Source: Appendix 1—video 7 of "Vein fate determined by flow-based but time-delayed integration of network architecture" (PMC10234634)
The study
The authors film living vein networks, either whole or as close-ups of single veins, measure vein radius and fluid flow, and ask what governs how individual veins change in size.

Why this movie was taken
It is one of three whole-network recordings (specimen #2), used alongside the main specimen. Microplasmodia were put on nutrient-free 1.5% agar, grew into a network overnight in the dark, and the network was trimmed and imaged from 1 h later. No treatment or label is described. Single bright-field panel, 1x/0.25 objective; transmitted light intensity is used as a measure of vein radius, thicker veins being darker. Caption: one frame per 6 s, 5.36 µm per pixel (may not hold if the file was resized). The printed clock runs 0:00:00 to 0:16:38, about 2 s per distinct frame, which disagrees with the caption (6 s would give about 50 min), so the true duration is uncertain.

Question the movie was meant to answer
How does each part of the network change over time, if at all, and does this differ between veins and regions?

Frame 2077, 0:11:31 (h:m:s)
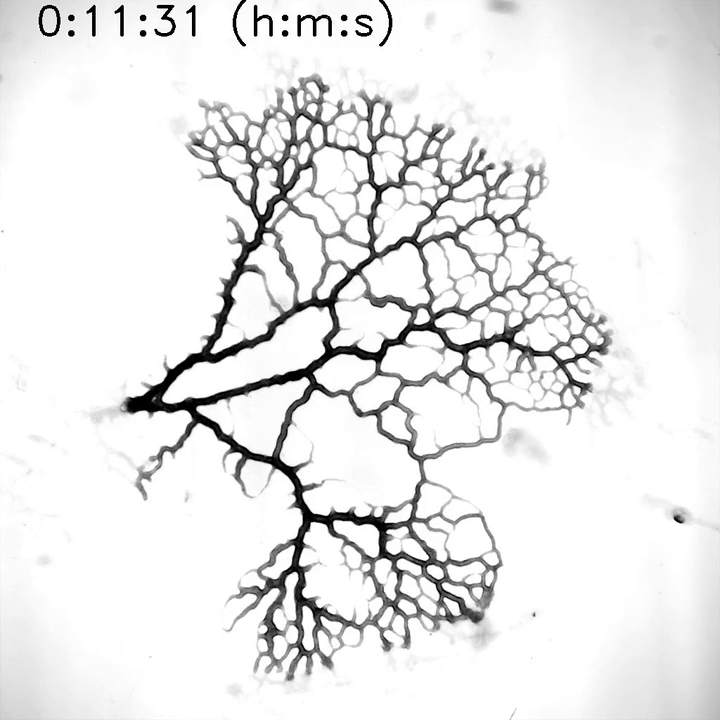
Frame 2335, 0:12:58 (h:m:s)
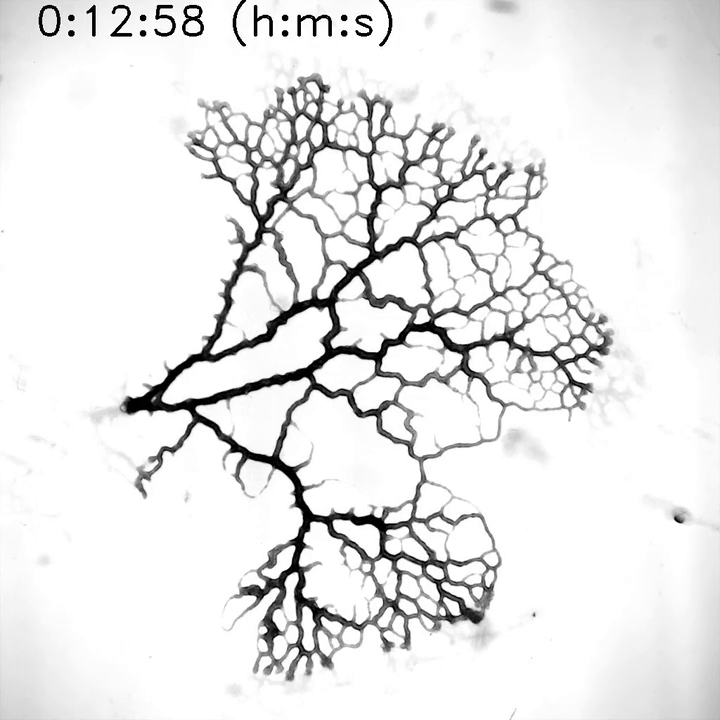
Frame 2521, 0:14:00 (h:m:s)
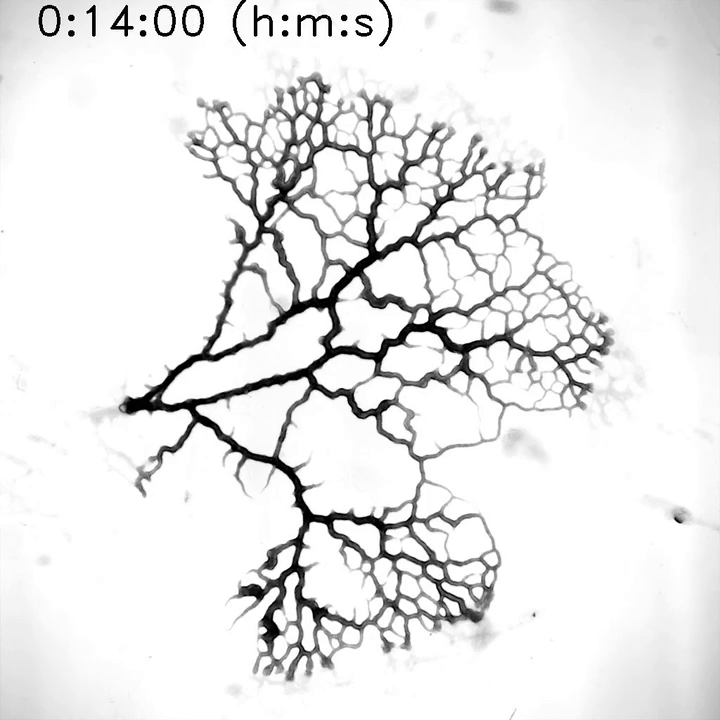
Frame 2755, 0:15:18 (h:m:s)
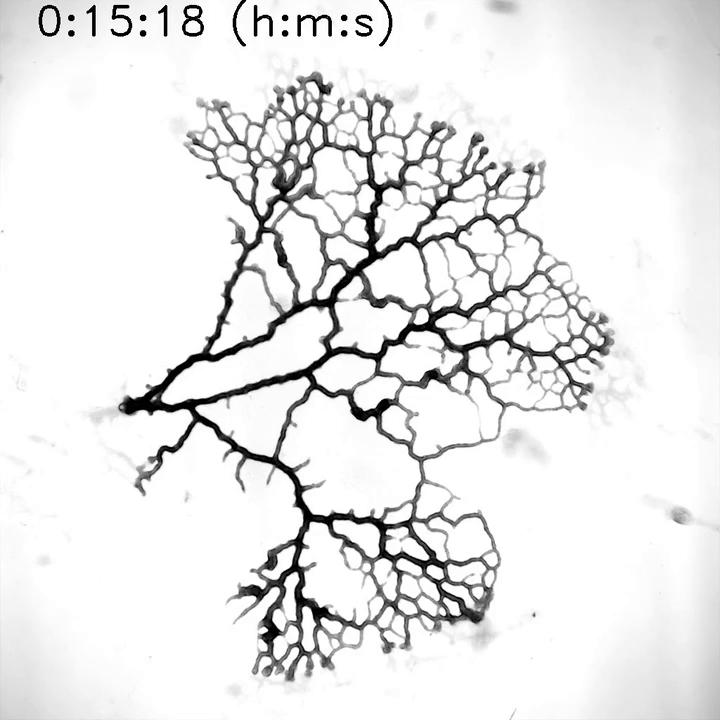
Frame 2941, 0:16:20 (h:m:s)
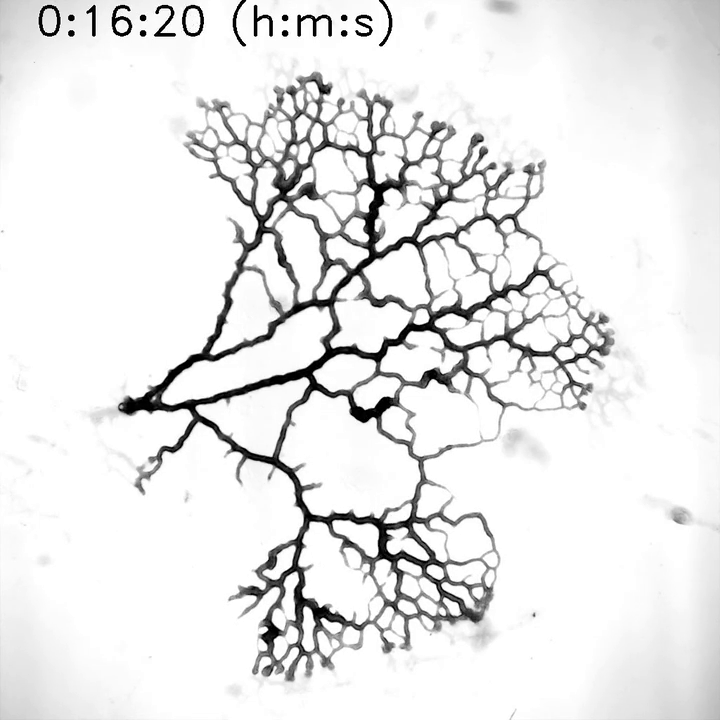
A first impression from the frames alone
Swellings appear one after another at distant sites, only in the last third, and do not follow the pumping rhythm. Seen: for two thirds of the movie veins keep fairly smooth outlines. Irregular dark lumps then start in the lower fan's near-side branches and at the fork knot (about frames 2077-2335), next in the chain (from about 2481), and last in the upper fan's middle branch (from about 2738). Most keep growing to the end, though the lower fan's partly drain. Sites far apart in one cell therefore leave the normal tube shape in a short window but not together. Inference: this may be a change of mechanical state, in which locally softened cortex balloons like an aneurysm (a wider tube bears more wall tension at equal pressure) and draws in endoplasm from slimming trunks. The alternatives are passive trapping beside collapsing veins, or early fragmentation under starvation or light stress. Gradual radius adaptation to flow does not obviously predict localised ballooning.

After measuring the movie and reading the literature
Slime mold veins swell locally during network remodelling
Late in one movie, 14 patches of vein in a single slime mold gained mass (1.3- to 9.3-fold) over many pumping cycles, and a clear pulse near the usual period remained in 5 of the 7 lumps tested; why they swell is untested.

The cause is not shown: flow, pressure and wall stiffness, the tests a mechanism needs, cannot be read from this bright-field movie.

What is seen is that short stretches of vein swell into dark irregular lumps at separated places in one reorganising slime mold. All six named sites tabulated gain 1.6- to 3.2-fold in optical mass while trunks and the right fan lose it. Focus, illumination and position are steady. Saturation makes the densest gains minimum values.

Strong local gains are commoner late: 18 and 15 patches per window after frame 1900, against 5 to 9 before. 'Only in the last third' is too strict, since 3 of 10 swelling boxes start earlier by threshold and several gain slowly from about frame 1300-1500. The reader's order fits the named sites but not whole regions, because some upper-fan sites precede the chain. Timing does not follow straight-line distance; distance along veins is untested.

The claim that lumps ignore pumping is not supported as worded. A clear late peak near the usual period remains in 5 of 7 lumps; one is weak and one lies at another period. Absolute amplitude rises in 6 of 7. Yet relative amplitude fell at 12 of 14 sites, and 4 of 14 lie below the control 10th percentile. Pulsing is therefore retained but may be weakened, which leaves local softening open.

Redistribution is the best-supported account. Between averaged windows total mass changes by 0.9%, zones around the 14 selected sites gain about 8,000 units and the rest loses about 8,600. This fits endoplasm moving from trunks and outlying meshes into growing vein stretches, but transport itself was not measured, the zones were selected for gain, and single-frame totals vary more. Site choice is unexplained. Trapping beside vanishing veins gains no support, though that test lacked a positive control. Growth lobes remain possible because tips thicken too.

Swelling occurs in 2 of 3 whole networks. Specimen #1 has two smoother mid-vein swellings, 2.8- and 2.1-fold, that later fall to 54% and 77% of peak. Specimen #3 shows tip lobes but no comparable lump.

The source paper displays these lumps in Appendix 1-figure 4B, while the passages read discuss vanishing veins and a growing dangling end. Appendix 2-figure 2, a pooled delay distribution including this specimen, was not opened. Vein thickening during remodelling is known; the scattered local form, undescribed in the passages and papers searched, is the modest new element.

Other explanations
1. Local cortical softening or ballooning (about 25%). For: local several-fold gain at near-constant total mass, irregular walls, relative amplitude down at 12 of 14 sites and below the control 10th percentile at 4 of 14. Against: absolute amplitude up in 6 of 7; 2 of 7 drain. Stiffness untested.
2. Nascent growth fronts or lobes inside the network (about 12%). For: tips darken too, specimen #3 builds tip lobes, L2 fills between neighbouring veins. Against: no spreading sheet seen by the end.
3. Passive trapping beside vanishing veins (about 5%). For: mesh beside U1 thins; by frame 1800 the vanished fraction is slightly higher near lumps (2.8 v 2.2%, p 0.24). Against: by the end it is 5.6 v 8.6% at 30 px (p 0.90), similar at 45 and 60 px; 14 sites v 287 controls. No positive control, so the negative is weak.
4. Early fragmentation under starvation or light (about 2%). For: nutrient-free agar. Against: lumps stay connected; the 2 specimen #1 swellings relax. No light-dose control.
5. Focus, folding or illumination artefact (about 1%). Against: steady sharpness and static marks, continuous growth.

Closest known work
Nearest: PMC10234634 (source; searched by passage, not read end to end): same specimen, lumps pictured; reports stable, growing and shrinking veins with 10-100 min adaptation. What is left as new: description and timing of local, scattered swellings, with pulsing clear in 5 of 7. PMC10212557 (opened, commentary): some veins vanish, others hold or thicken; no local lumps. PMC8782570 (opened by keyword): contraction modes; the passage returned concerns rhythmic dilation. PMC11528663 (opened by keyword): starvation and vein diameter; no matching passage. PMC13635908 (opened by keyword): tube v migratory-fan actin, relevant to rival 2; no swelling event. PMC7810851 (abstract only): network remodelling. Nine searches found no paper on slow mid-vein swellings, but they cover open titles and abstracts only; older Physarum work was not reachable.

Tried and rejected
Outward spread by straight-line distance: not found; vein-path distance untested. More vanishing veins near lumps: not found, without a positive control. Complete loss of pumping: rejected in 5 of 7 lumps, unclear in C2 and L2; reduced relative pumping not rejected. Global darkening, drift, defocus: rejected. Half-width onsets were noisy and replaced by smoothed mass. A check ran out of memory and was rerun. The 'low left' box in specimen #1 missed its target and is not used.

